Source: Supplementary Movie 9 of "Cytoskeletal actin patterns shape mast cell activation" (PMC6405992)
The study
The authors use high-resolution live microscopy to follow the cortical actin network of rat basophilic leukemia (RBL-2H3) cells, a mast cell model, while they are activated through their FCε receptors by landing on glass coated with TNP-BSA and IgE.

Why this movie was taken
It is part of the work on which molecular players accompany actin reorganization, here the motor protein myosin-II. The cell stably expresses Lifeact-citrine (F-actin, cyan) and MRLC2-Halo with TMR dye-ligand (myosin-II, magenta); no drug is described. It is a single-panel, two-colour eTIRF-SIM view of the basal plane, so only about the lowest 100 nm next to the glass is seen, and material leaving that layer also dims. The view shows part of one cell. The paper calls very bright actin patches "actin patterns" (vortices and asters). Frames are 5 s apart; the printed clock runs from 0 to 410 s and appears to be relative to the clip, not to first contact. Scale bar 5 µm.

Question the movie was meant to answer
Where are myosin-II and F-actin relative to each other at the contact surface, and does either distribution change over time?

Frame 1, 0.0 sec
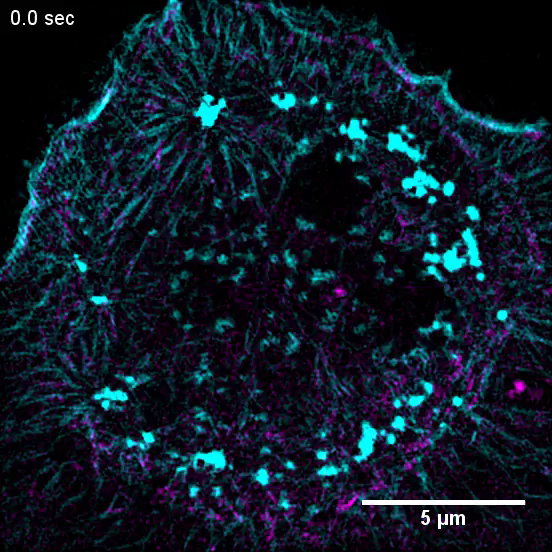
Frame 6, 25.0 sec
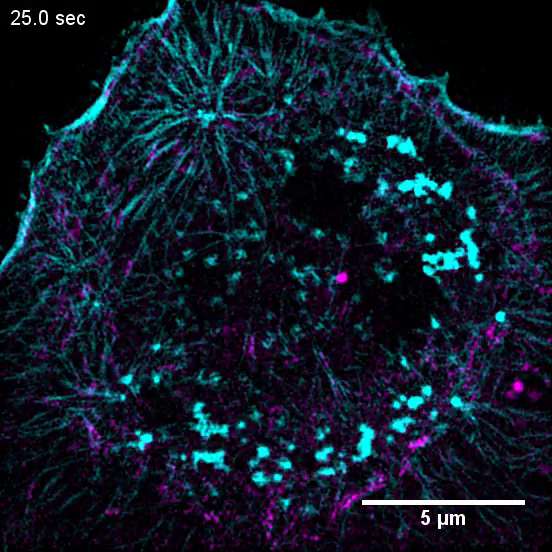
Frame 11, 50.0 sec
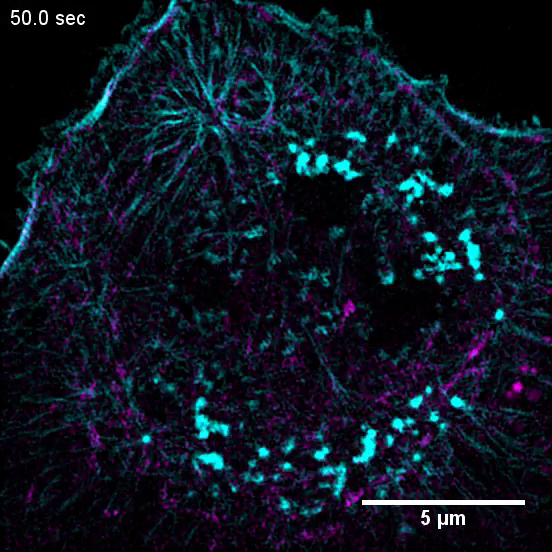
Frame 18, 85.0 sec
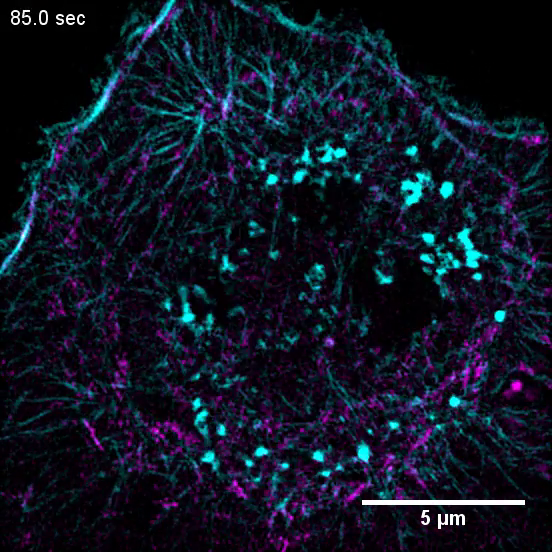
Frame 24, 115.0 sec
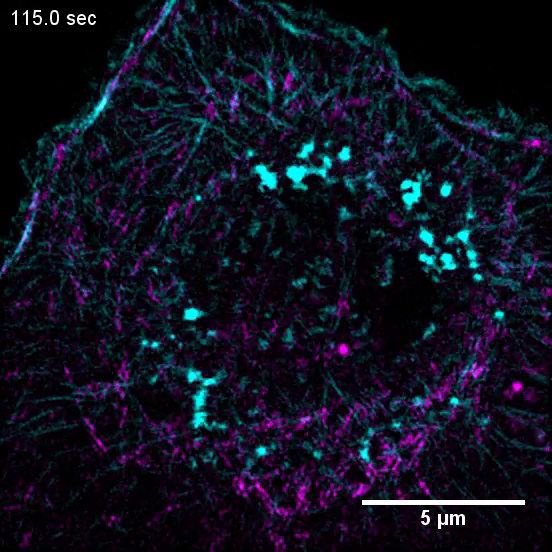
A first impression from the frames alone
Two actin dots stay fixed for over 4 minutes while other patches turn over in tens of seconds. Seen: two small F-actin dots hold essentially the same position from 0 s to at least 255 s, and probably to about 270 s. The lower one briefly enlarges at 195-210 s and has fine filaments fanning outward from it. Patches nearby appear, split and vanish repeatedly. The myosin-II streaks that form, scatter and re-form lie along the band that passes both dots. Inference: these could be a different class of actin structure from the transient patches (podosome-like, adhesion-anchored, or a stable aster core). They might anchor the bundle on which motors repeatedly assemble. The earlier notes treated all patches as one population.

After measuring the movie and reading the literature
Many actin patches stay put, not just two
Two bright actin dots under an activated mast cell do hold their places for over four minutes, but at least 20 other patch sites in the same cell are similarly persistent, and one of the two dots fades almost away twice before refilling on the same spot.

When a mast cell spreads on antigen-coated glass, its actin cortex opens and then closes behind a ring of bright patches. The first reader saw two dots at the ring's outer right that stay while others come and go, and proposed a separate, anchored class that might hold a myosin bundle. The tests that would decide this, an adhesion marker and FRAP, do not exist in these data.

The dots are real and fixed: they wander 0.9-1.4 px (about 30-40 nm), no more than a stationary bead. The lower is detected from 0 to 270 s. The upper fades around 120-135 s, partly recovers as a small ring, fades again around 155-175 s, then refills on the same spot until 260 s. Field dimming explains only part of the first fade, and a weak residue remains throughout.

They are not exceptional. Of 283 sites, 22 were occupied in at least 30 of 56 frames, against none in jittered nulls; the lower dot ranks second and the upper fifth. Persistence has a continuous tail and does not follow radius, isolation or mean myosin. An excess of fixed sites appears in 3 of 3 other testable movies (S1, S6, S12), though these automatic counts include some edge or rim actin. In S6, two isolated outer dots contain Arp2/3. The simplest account, an inference, is ordinary vortex/aster patterns seen clearly because they are alone.

Anchoring is weak. The myosin band runs between the dots, but n=2 and the band is strong after both have gone.

Patch brightness is lower when surrounding myosin is higher: 24 of 30 persistent sites in this one cell, median rho -0.27 against -0.01 for mismatched sites. The sites overlap, lags disagree, and some dips of the upper dot come without raised myosin. The association is seen; cause is untested, and exclusion would suffice. The paper already reports myosin rising as patches disassemble.

What is left as new is modest. In 16 of 118 terminations the patch returned to its site (13.6%, against 1.5% nearby; 6.6-20.8% across thresholds). Most never return, and the control includes places unsuited to patches. One cell; local lifting or incomplete disassembly are not excluded.

The source text gives no individual lifetimes and says patterns travel with the wave over 110 s, though Fig. 3f shows averaged patterns lasting minutes. Of the papers opened, HeLa asters are nearest and actin nodes drift, unlike these. Podosome oscillations were seen only as abstracts.

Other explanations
1) Distinct podosome-like or adhesion-anchored class: about 10%. For: small, round, fixed, refills on the spot. Against: no gap in occupancy, no link with isolation or radius, no obvious lasting myosin ring. Untested: adhesion markers. Arp2/3 cannot discriminate, being expected in both.
2) Dots anchor the myosin bundle: about 10%, compatible with the best explanation. For: band lies between them and leaves the line at the ends; both are in the top 13% for surrounding myosin. Against: bundle is strong after both dots have gone (frames 56-60); persistence unrelated to myosin across sites (rho 0.01). Untested: end-positions of stacks against chance.
3) Focus or display artefact: under 5% for the dots themselves; field and lower dot stay bright in frames 28-36 while the upper is dim. Local lifting out of the 100-nm layer for the upper dot's fades: about 20%, not testable without a membrane dye.
4) Debris or autofluorescence: under 3%; the dots change shape, split or form rings and fade out by about 290 s.

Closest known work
Nearest opened: PMC6405992 (source): same cell; myosin rise with pattern disassembly reported. Left as new: site fixity, occupancy spread, and refilling after a fade.
PMC5316839 (HeLa vortices, stars, asters; passages opened): same kind of structure, Arp2/3-nucleated; Arp2/3 residence about 20 s at asters; authors saw no similarity to podosomes. Site reuse not in the passages read.
PMC5708734 (cortical actin nodes; passages opened): sub-micron actin clusters that recruit podosomal proteins, drifting at about 0.011-0.013 µm/s. At that speed a dot would move about 3 µm in 260 s; these do not.
PMC10202956, PMC5802837 (podosome oscillations and myosin; abstracts only): cycles of individual podosomes; leads, not tested.
PMC11378572 (mast-cell actin waves; abstract only): waves, not discrete sites.

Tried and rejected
Two-class split by persistence: continuous tail; mixture BIC favoured 3 components but is degenerate on integer counts and was discarded. Persistence against myosin, radius, isolation: none. Global drift: bead fixed. Myosin as trigger: lags disagree between dots, and the upper dot's partial dip at frames 11-13 and the start of its first fade (frames 22-26) come without a raised myosin ring (a check plot), against a simple myosin-driven account. Strict frame-to-frame linking without gaps gave a median track of 2 frames and only 4 of 475 tracks of 40 or more frames, so persistence depends on counting sites. First S6/S1 counts were contaminated by scale bars, repeated without them. First null crashed, rerun. S6 long v short sites: Arp2/3 contrast medians 4.8 v 3.4 with broad overlap, not separable.

